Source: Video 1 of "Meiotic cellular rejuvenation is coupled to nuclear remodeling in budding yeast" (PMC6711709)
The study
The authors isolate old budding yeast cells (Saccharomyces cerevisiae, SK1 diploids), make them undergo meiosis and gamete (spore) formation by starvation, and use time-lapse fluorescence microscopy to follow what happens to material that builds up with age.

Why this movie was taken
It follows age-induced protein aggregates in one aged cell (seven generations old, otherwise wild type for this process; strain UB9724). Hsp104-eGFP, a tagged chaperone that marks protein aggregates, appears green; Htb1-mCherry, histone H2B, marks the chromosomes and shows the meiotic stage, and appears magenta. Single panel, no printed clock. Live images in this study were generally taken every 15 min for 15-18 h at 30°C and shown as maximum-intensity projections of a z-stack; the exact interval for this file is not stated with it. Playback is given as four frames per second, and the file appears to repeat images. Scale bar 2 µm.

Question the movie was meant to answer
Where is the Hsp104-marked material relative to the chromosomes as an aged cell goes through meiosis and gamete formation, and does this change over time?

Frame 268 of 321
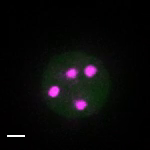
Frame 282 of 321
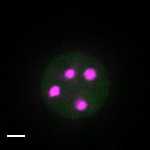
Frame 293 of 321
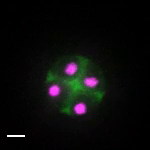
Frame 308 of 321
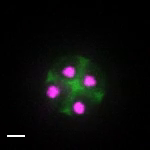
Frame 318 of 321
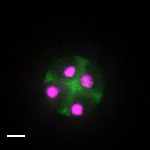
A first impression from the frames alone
Hsp104-channel signal brightens more than threefold in the gaps in the same step as the mother shrinks. Seen: in one step the outline falls from about 7.5 to 6.5 µm, a bright star with four arms appears, and four dim compartments are revealed that were not visible before. Inference: if nothing but concentration acts, a threefold rise with this loss of volume needs the spores to fill roughly three quarters of the ascus, which is demanding for rounded spores. A second cause is therefore likely. The mother plasma membrane may fail, losing turgor and letting acid contents equilibrate with the medium, which would unquench pH-sensitive eGFP. The movie does not show membrane integrity, and the estimate assumes a sphere and a projection that reports concentration.

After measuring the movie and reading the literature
Leftover mother-cell contents brighten when the ascus shrinks
Hours after a sporulating yeast cell's aggregate has gone, the mother cell shrinks within one time step and its leftover fluorescent contents are confined to the gaps between the four spores, where they look about twice as bright (three- to fourfold in the brightest parts), most simply because they are concentrated rather than because of a pH change.

What could not be tested comes first: there are no 3D stacks, no membrane dye and no untagged cell, so the cause of the collapse and the state of the mother's membrane are inferred.

When yeast makes spores the mother cell dies around them and its wall becomes the ascus. In Video 1, between frames 284 and 285 (15 min), the cell shrinks from 7.6 to about 6.5-6.8 µm and a four-armed star appears between four dim spores. The observation is real. The gap median rises 2.1-2.4 times; only the brightest tenth reaches 3.1-3.7 times.

The event is ordinary. It is clear in 2 of 5 other movies (10, 3), dim in one (2), little more than contraction in one (4), and absent from one that ends uncollapsed (13). Figures 4A, 6C and 6D picture it without legend comment. Figure 1B stops before it.

The proposed second cause, eGFP unquenched as an acid interior meets the medium, is not supported. In the one two-tag cell measured, mCherry rises 1.8-2.25x and GFP 1.9-2.2x, while a neighbour stays flat. mCherry is little affected by such pH changes (established knowledge). In Figure 4A the Hsp104-mCherry star is strong while Nup170-GFP in the same cell is weak. In Video 1 eGFP does not dim when the aggregate vanishes, the inferred time of vacuolar lysis (83.3k to 83.1k).

Concentration can explain the median: at 6.5-6.6 µm, a 2.1-fold rise needs spores to fill about half of the ascus. Evidence against a pure concentration account: at 6.84 µm that becomes 68%, the brightest parts need over 70%, GFP slightly exceeds mCherry in most measures, and the red channel rises a little in gaps. A small extra term, such as autofluorescence or pH, is therefore open. Geometry also adds contrast.

Ascus compaction with vacuole rupture is stated in a review (PMC10890087). What is left as possibly new is timing. In 5 of 5 movies that reach it, collapse follows clearance of excluded material by 14-21 steps, about 3.5-5.3 h if all use 15 min, and one cell with visible lysis waits at least 21 steps without collapse. This suggests a mother that keeps its volume for hours after its vacuole has gone, then loses it quickly. The primary mega-autophagy papers could not be read. An impermeant dye filmed beside untagged cells would test both membrane failure and autofluorescence.

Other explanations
(a) pH unquenching of eGFP as a major term: ~7%. For: eGFP is acid-sensitive; GFP rise slightly larger than mCherry in most measures. Against: mCherry rises nearly as much, and stars occur in mCherry-only Hsp104 panels.
(b) Autofluorescence as main cause: ~7%. For: red also rises in gaps (main 21.8 to 32; video 3 19.7 to 34.6; video 4 and video 2 show some green rise), and weak Nup170-GFP gap signal in Fig. 4A. Against: green star in Video 1 far above noise, faint in videos 2 and 4 at similar GFP settings; Fig. 4A green gap signal is weak. Noise is a crude yardstick and no untagged cell exists.
(c) Projection geometry alone: ~8%; it explains dark spores but not the raised gap maximum.
(d) Protease-freed GFP (Fig. 7E-F): may feed the slow 83k to 105k rise over frames 182-277; too slow for one step.
(e) Display or splice artefact: <2%.

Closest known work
Nearest: PMC10890087 (opened), review stating that mother vacuole rupture leads to digestion of incompletely developed spores and 'compaction of the ascus'. Same: shrinkage. Left as new after it: the one-step gap brightening and the delay after clearance, neither described in passages read. 
PMC6711709 (source, opened): pictures the star, does not discuss it in passages read. 
PMC6993124 (opened): mother death by vacuolar rupture; no brightening or delay in passages read. 
PMC8562846 (opened): vacuole lysis destroys excluded ER; no collapse in passages read. 
Primary mega-autophagy papers (2012, 2015) not found in the open collection; what they say about timing is unchecked.

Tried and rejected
A 3x rise for the whole gap. Summed projection as a conservation test. Lamp or contrast change (neighbour flat, nuclei constant). Red bleed as the star's source. Half-maximum outlines after collapse (7.3 and 7.85 µm, inflated by glow). Automatic area threshold as a collapse marker in videos 2 and 4 (area flat; the step was taken from gap brightness and by eye). First scan of video 10 stopped one step short, so frames 297 and 303 were compared directly.

